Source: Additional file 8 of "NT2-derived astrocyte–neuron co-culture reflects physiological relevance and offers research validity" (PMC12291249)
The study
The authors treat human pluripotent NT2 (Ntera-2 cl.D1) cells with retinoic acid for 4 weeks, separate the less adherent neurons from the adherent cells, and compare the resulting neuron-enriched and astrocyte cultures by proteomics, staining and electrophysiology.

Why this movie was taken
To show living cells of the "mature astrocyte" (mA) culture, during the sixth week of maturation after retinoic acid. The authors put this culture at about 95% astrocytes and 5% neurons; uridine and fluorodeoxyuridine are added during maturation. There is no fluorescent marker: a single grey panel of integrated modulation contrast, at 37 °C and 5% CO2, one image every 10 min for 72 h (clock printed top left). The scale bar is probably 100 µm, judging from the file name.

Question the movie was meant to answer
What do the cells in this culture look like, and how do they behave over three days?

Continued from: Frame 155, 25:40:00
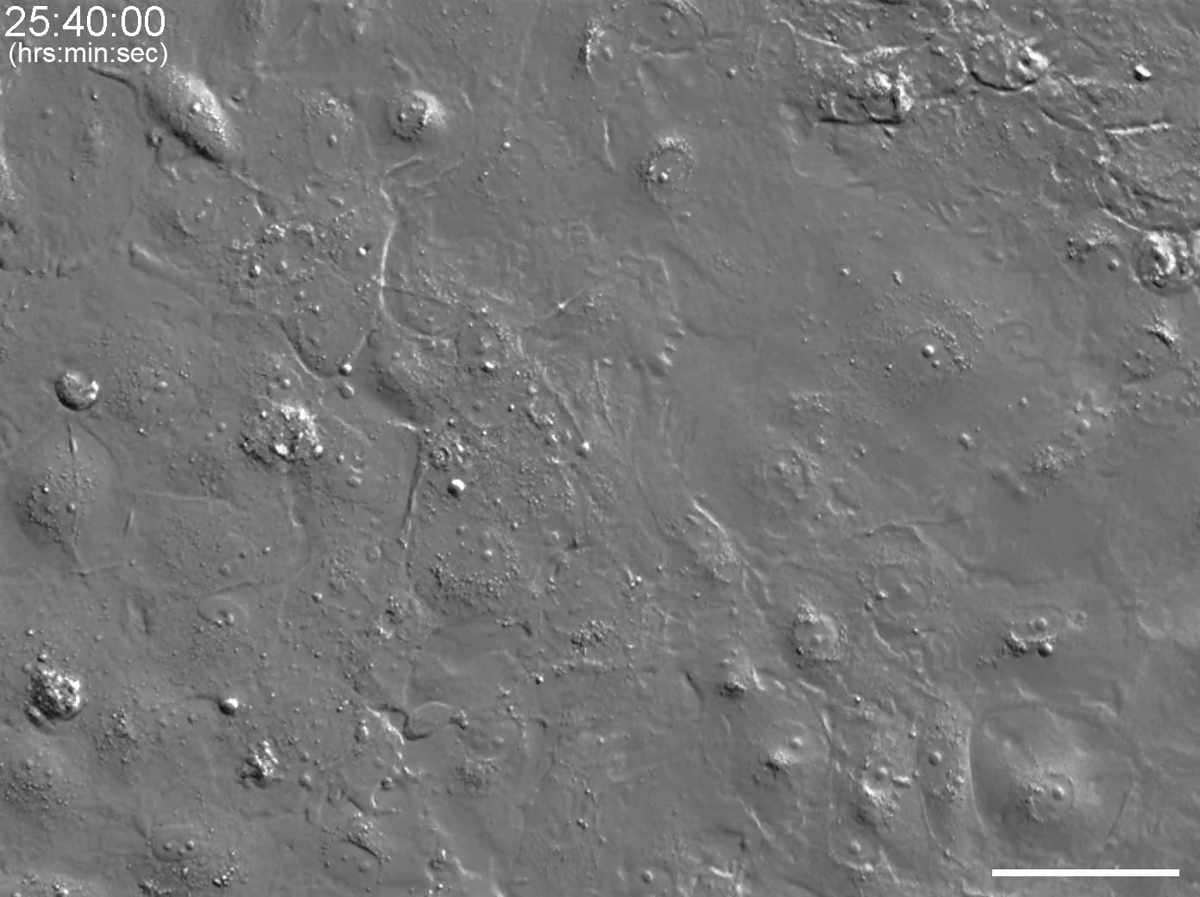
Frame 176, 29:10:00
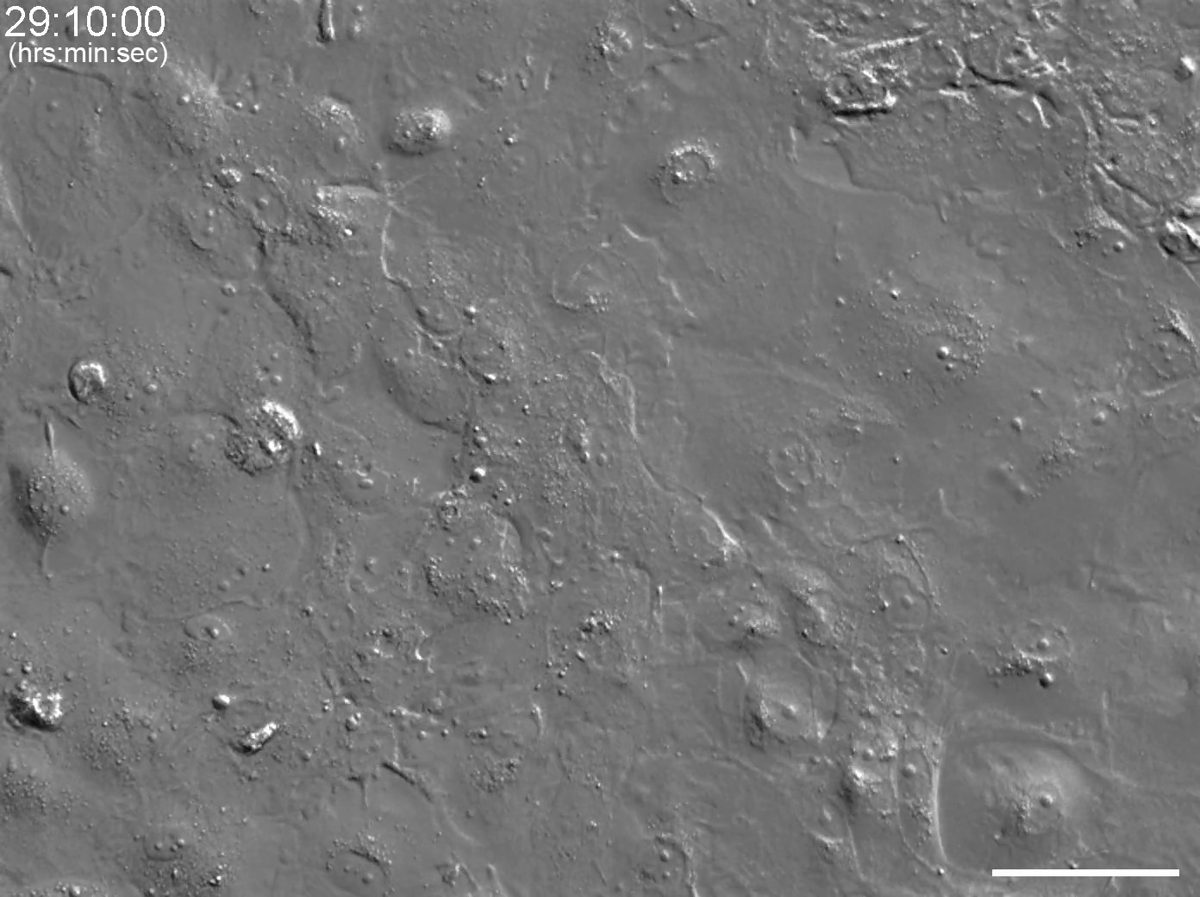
Contraction moves from one cell to another, so the sheet keeps changing shape while its flat nuclei hold their places; I see no division. A broad, flat cell at the left margin narrows into a domed spindle with taut points at both ends, mainly between about 26:50 and 28:00. The tall oval cell at upper left stays raised until about 28:00, then sinks nearly flat. Actomyosin tension against a few remaining adhesions, and its release, would explain both.

The slender cell keeps its edge taut against the large domed cell throughout, so tension lasts longer at that border than in most of the sheet. In the centre, one long strand disappears as another edge sharpens into a ridge.

The loose granular mound left of centre rounds up into a compact body, so it is not simply disintegrating. At lower left an irregular clump condenses by 26:20 into a refractile rod that later tilts, probably loosely attached remains. The rough right-edge cell becomes irregular as it nears the field margin, with no daughter pair visible.

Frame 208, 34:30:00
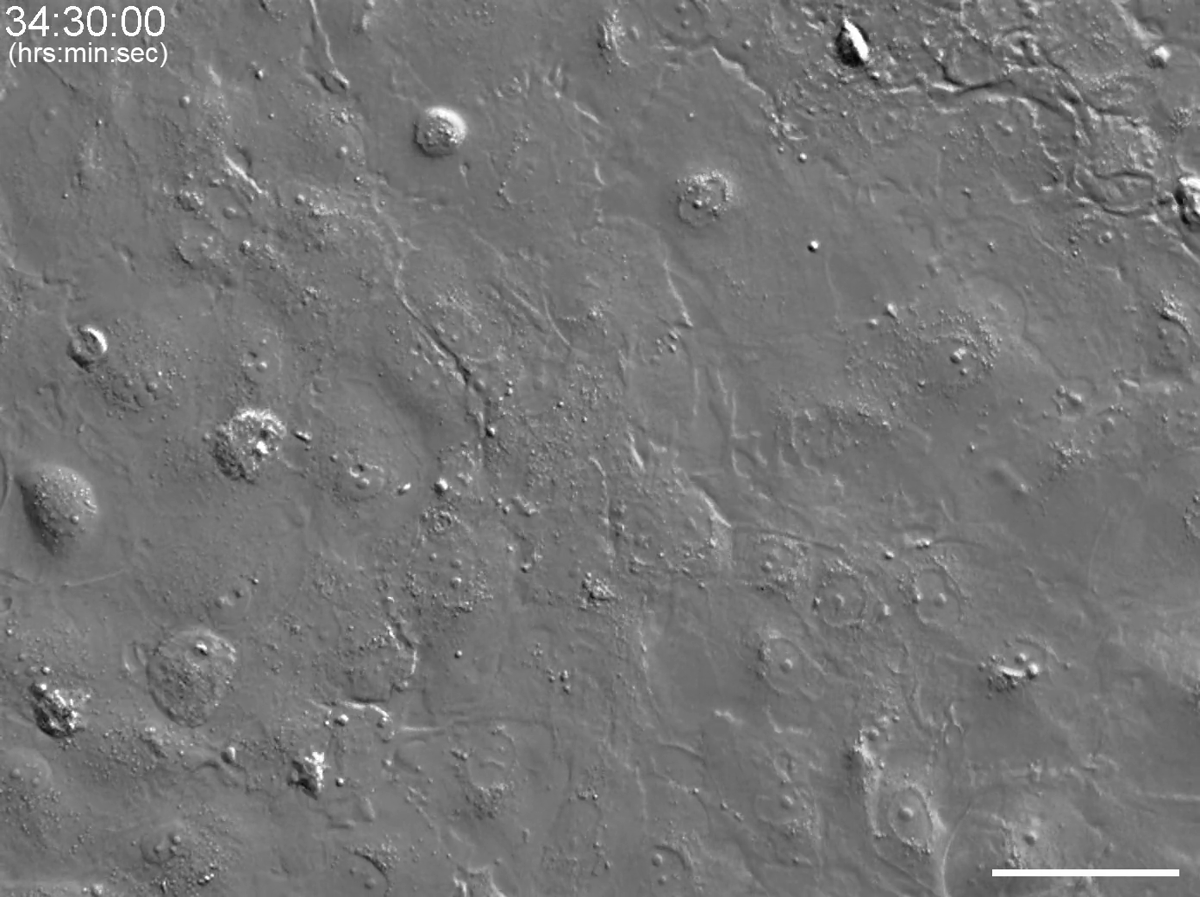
Cells at the lower right relax and drift apart, showing that the sheet is less fixed than I described: the domed cell's nucleus shifts roughly 25 µm toward the group of three nuclei above it, while the slender cell moves a similar distance away. Both domed cells flatten, nuclear outlines clear, and the slender cell's taut edge softens mostly after 32:40. Falling actomyosin tension and respreading would explain this, with elastic recoil or crawling moving the nuclei.

Contraction continues elsewhere. A flat lower-left cell gathers into a sharp-edged granular mass and then a dome between 33:40 and 34:30, and the left-margin spindle loses its upper point by 31:50 and becomes rounder, probably as an adhesion releases. The tall upper-left cell that sank stays flat, while a smaller raised cell beside it tightens into a smooth, taller dome.

In the wrinkled sheet, a thick mass detaches into a rough clump by 31:00, then condenses into a refractile body by 31:50, shedding granules beside it. Cell death is likely, though extreme retraction remains possible. I see no division.

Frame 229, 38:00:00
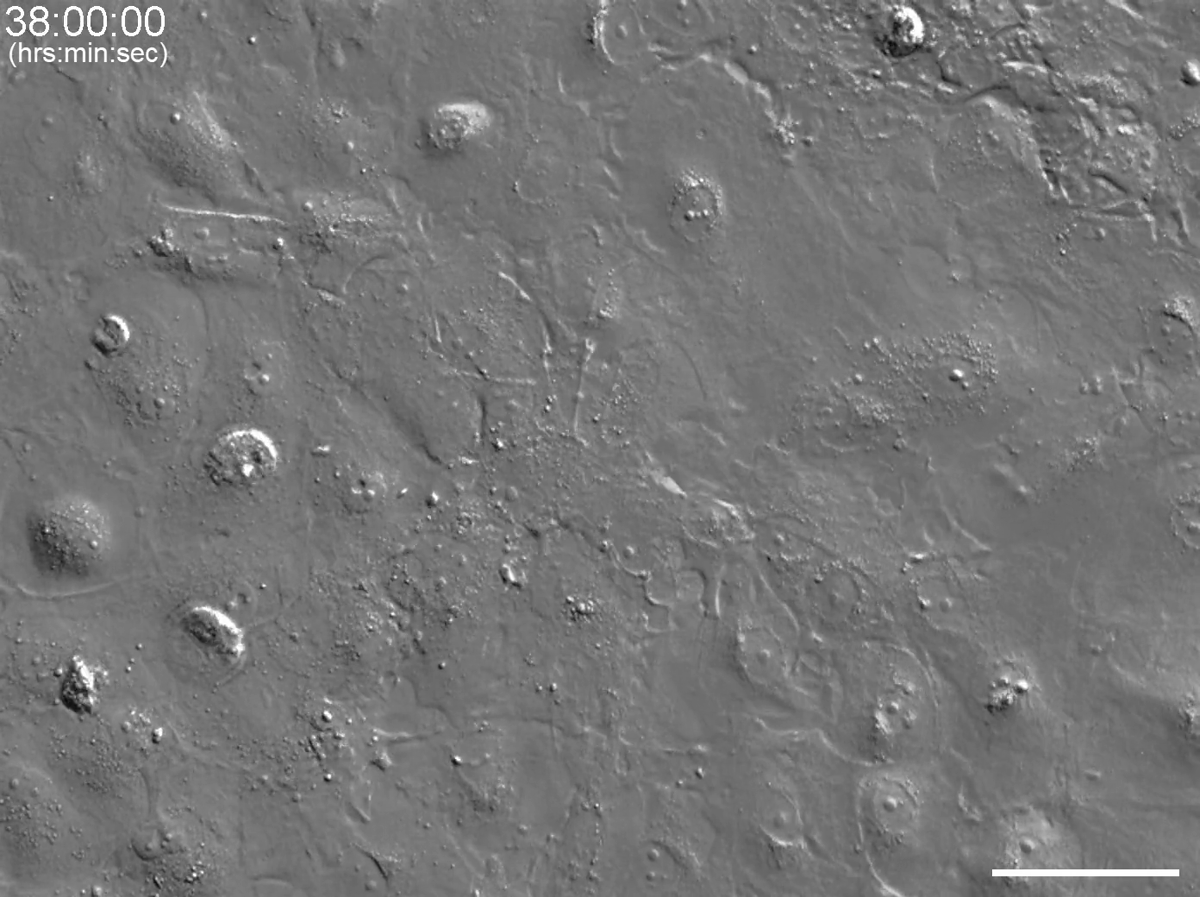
The lower-left cell that had just formed a dome goes on to contract violently, the most abrupt change of this interval. At 35:00 it bears smooth, rounded loops at one margin, probably blebs where pressure lifts membrane off the actin cortex. By 35:40 its granular contents have gathered into a dense, refractile bean at one side, with a thin, clear apron around it. It then holds that form for over two hours. Early death fits the blebbing and condensation, but it has not fragmented, so extreme actomyosin contraction remains possible.

Nearby, a refractile clump scatters into granules around 36:20, probably disintegrating remains. The compact body left of centre develops a smooth, rounded rim without moving far.

At the upper left, a cell edge pulls straight and taut by 36:20 beside a rising, spindle-shaped cell, while a long central strand disappears, so tension keeps shifting between cells. The refractile body in the wrinkled sheet rounds up and drifts roughly 25 µm, consistent with loose attachment. I see no division.

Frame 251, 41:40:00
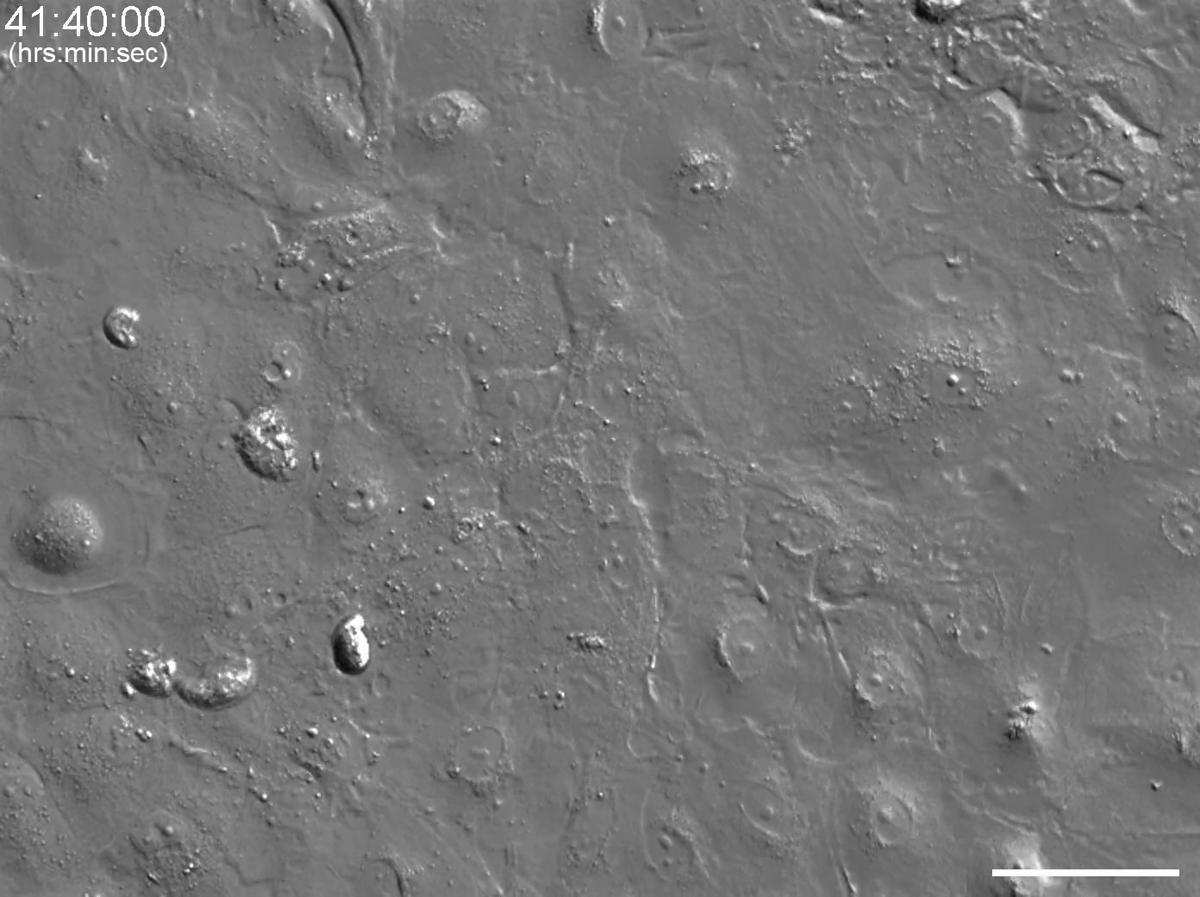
A second flat cell collapses while the bean-shaped one recovers some spread, so similar contractions may not share an outcome. The flat, granule-rich cell below and left of centre wrinkles by 39:10, draws into ridges by 39:50, and is a dense, refractile body by 40:30. It then shrinks to a smooth bean with a small bulge. Such fast, lasting compaction suggests early apoptosis, though extreme actomyosin retraction remains possible until it fragments or respreads.

The earlier bean softens around 39:10, its granules spread into the clear apron and then gather at the opposite margin, and it shifts roughly 25 µm. That weakens my early-death reading and favours a living, motile cell. A refractile clump moves about 40 µm to meet it by 41:00; I see contact but no uptake.

At the upper left the taut edge slackens after 39:50 as a thick ridge rises at the top margin, and a new ridge forms near the centre, so tension still shifts between cells. I see no division.

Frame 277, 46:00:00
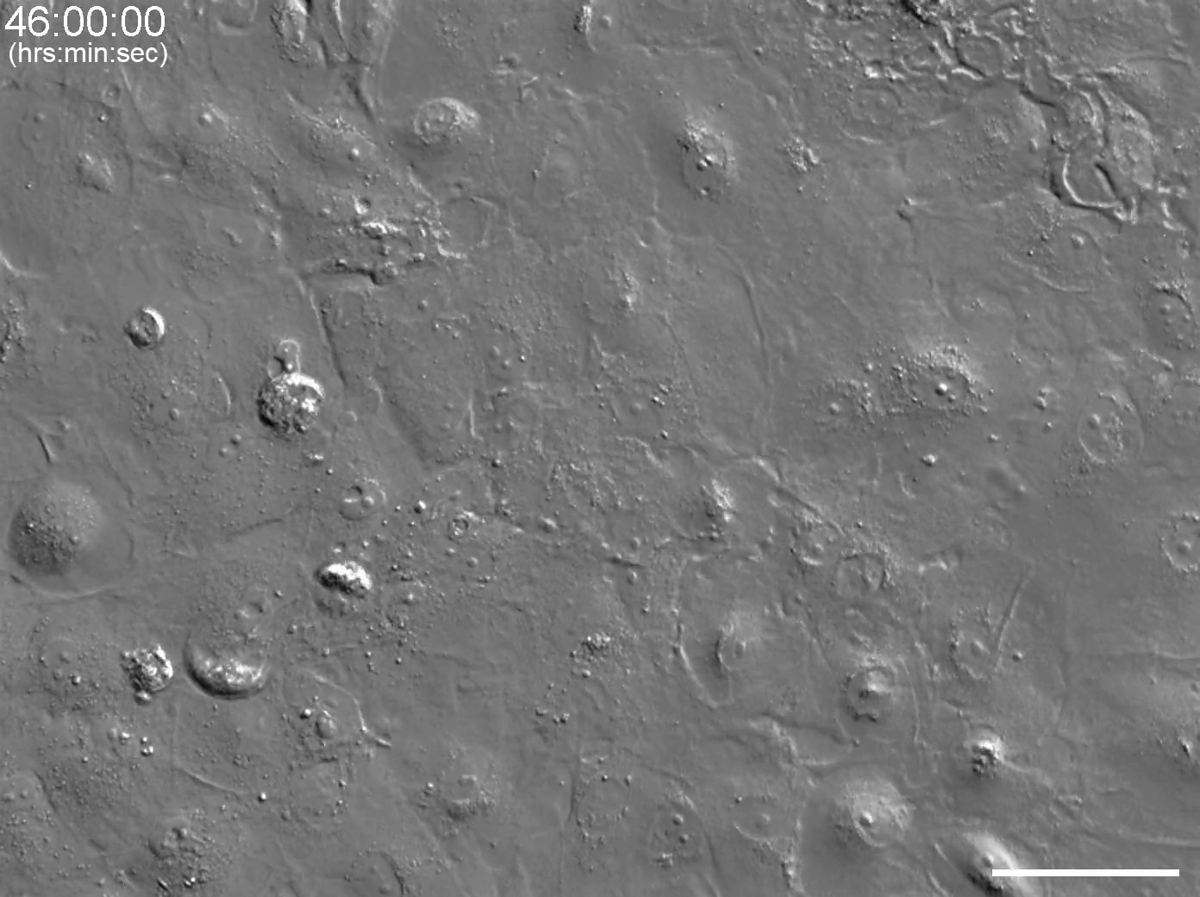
The second collapsed cell partly re-expands, weakening my early-apoptosis reading. By 42:20 its dense bean has swollen into a rounder, granular body, and by 43:10 a thin, clear apron shows beside it. That resembles the form the first bean took, and it then shifts roughly 30 µm in all without fragmenting. A living, loosely attached cell with its granules drawn to one side now seems likelier, although slow death with swelling remains possible.

The first bean smooths into a crescent beneath a broad, clear dome and parts from the refractile clump by 46:00, so their contact ended without visible uptake. The compact body left of centre rounds, then moves roughly 20 µm, mostly after 45:20, until it lies against the nucleus of a flat cell. That nucleus holds two nucleoli and is dented by a round, clear inclusion, probably a vacuole; its outline becomes sharper through the interval, suggesting that it is being compressed or is shrinking.

Tension still shifts within the sheet: the upper-left cell pulls into taut ridges until about 44:30, then slackens into a granular heap while a straight cell edge sharpens below it. The long central strand disappears. I see no division.

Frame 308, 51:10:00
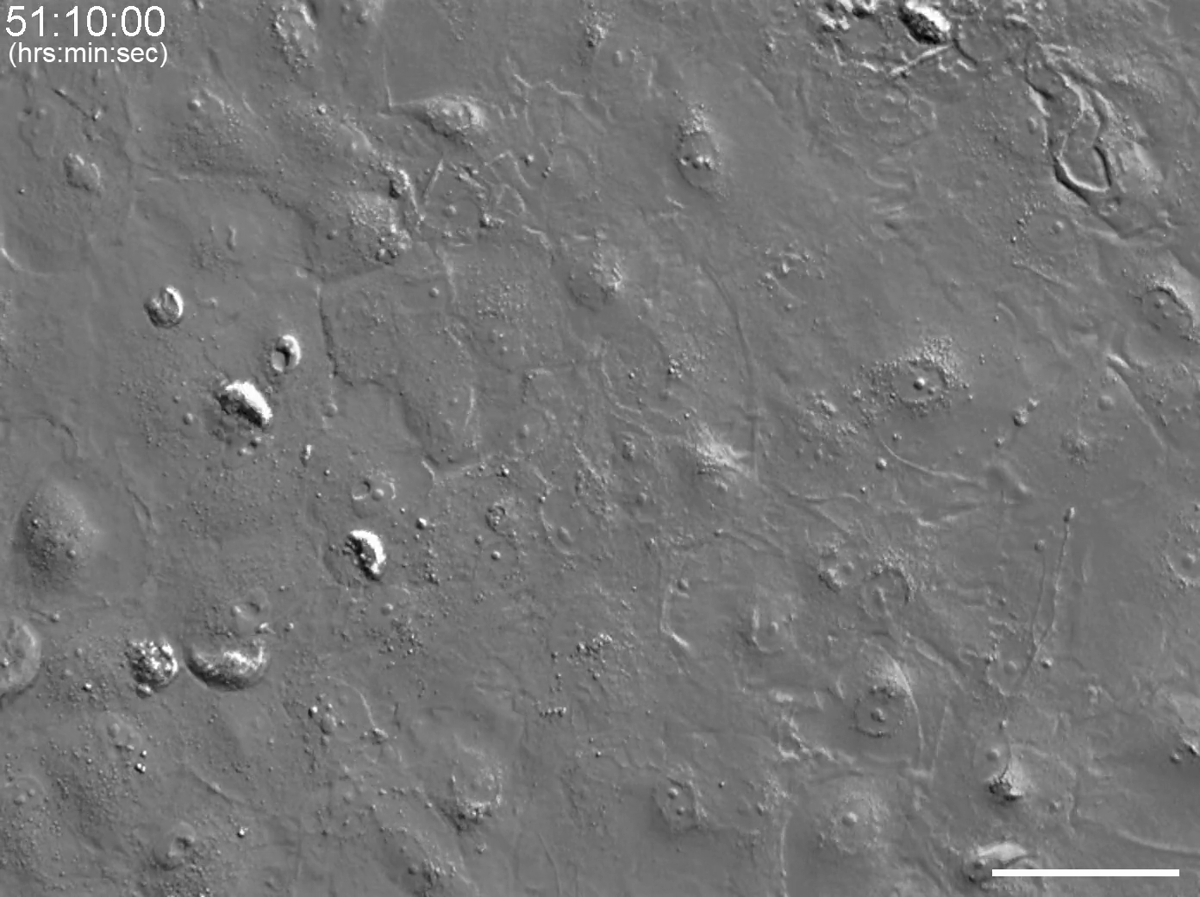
A third rounded body takes on the bean form, showing that this shape can last for hours and is not simply a brief step before fragmentation. The compact body left of centre parts from the flat cell's nucleus after 46:50 and shifts roughly 25 µm. By 48:40 its granules have gathered into a dense crescent, which swings to another side, leaving a clear apron by 51:10. The second bean's granules also change sides. Cytoskeletal rearrangement or whole-cell rotation in living cells would explain this; passive movement inside a swollen, dying cell remains possible. The nucleus it left has shrunk to about 20 µm long under its vacuole-like inclusion, so that flat cell may be failing. A further granular, rounded body rises at the left margin by 48:40, below the domed cell. The first bean and the refractile clump touch again, without visible uptake.

At lower right, the domed cells flatten further. A thin process beside a ringed nucleus lengthens from about 55 µm to roughly 125 µm by 49:30. It forks into two branches with swollen tips, and its beaded base reaches a small compact cell. Such extension suggests a neurite, but a glial process or exposed cell edge could look similar. I see no division.

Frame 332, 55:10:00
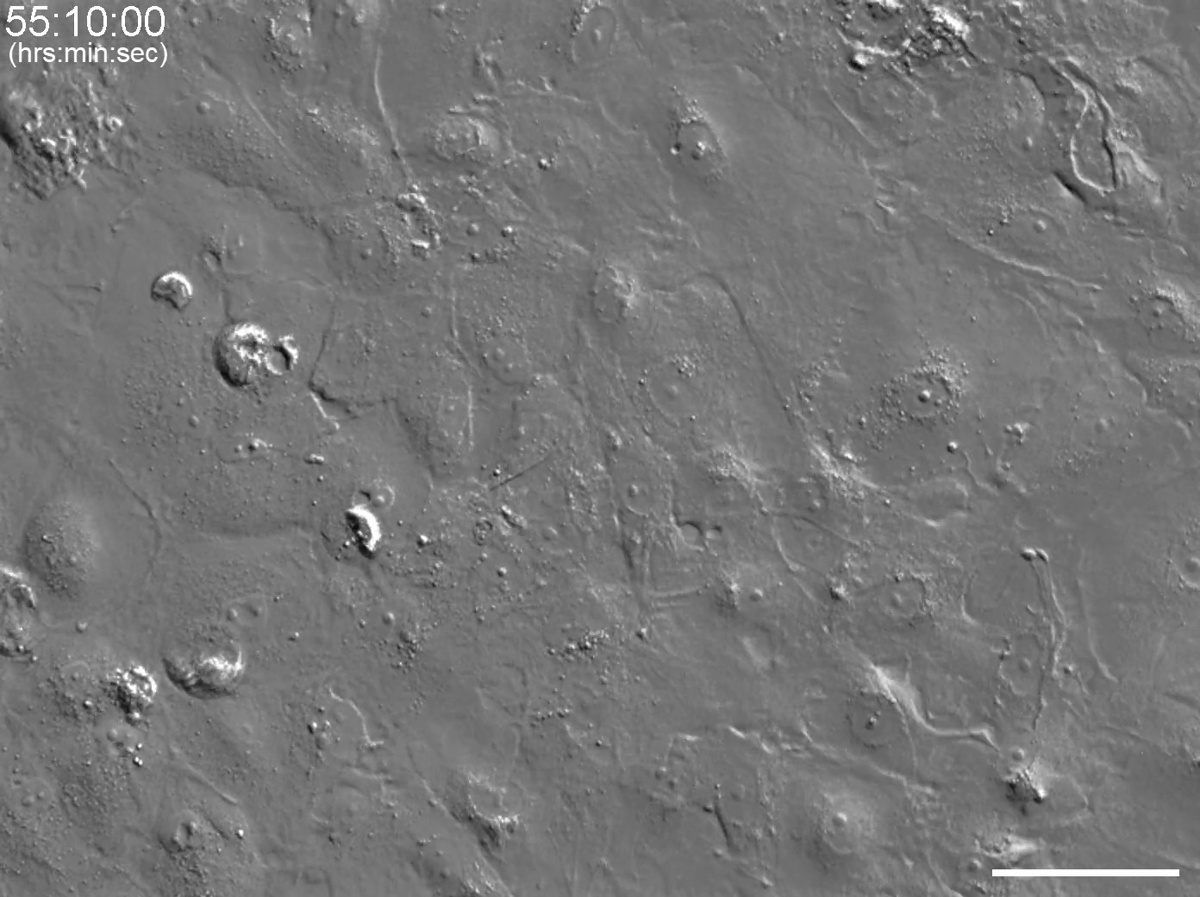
A flat cell at the upper-left corner collapses where it lies, the fastest change of this interval. It is flat at 52:30, its edges are drawing in at 52:40, and a rough, granular mass about 60 µm wide with tapered points below stands there by 53:10. The mass then loosens and broadens by 55:10. Actomyosin retraction with adhesion release fits, and early death remains possible.

The third bean's granules spread and regroup over tens of minutes, filling the body by 53:50 and forming a horseshoe by 55:10. It moves roughly 28 µm to lie again against the flat cell's shrunken nucleus, now a small, sharply raised ring. A motile cell would explain this, though loosely attached bodies can also be carried passively.

The long branch of the forked process shortens by about 20 µm. Its swollen tip comes down beside that of the shorter branch, and by 54:50 the two bulbs lie side by side, so the branches have drawn together. Neurites, glial processes and retraction fibres can all do this, so its identity stays open. Late in the interval, the adjacent domed cell's edge draws into a long, taut ridge toward the process's base. I see no division.

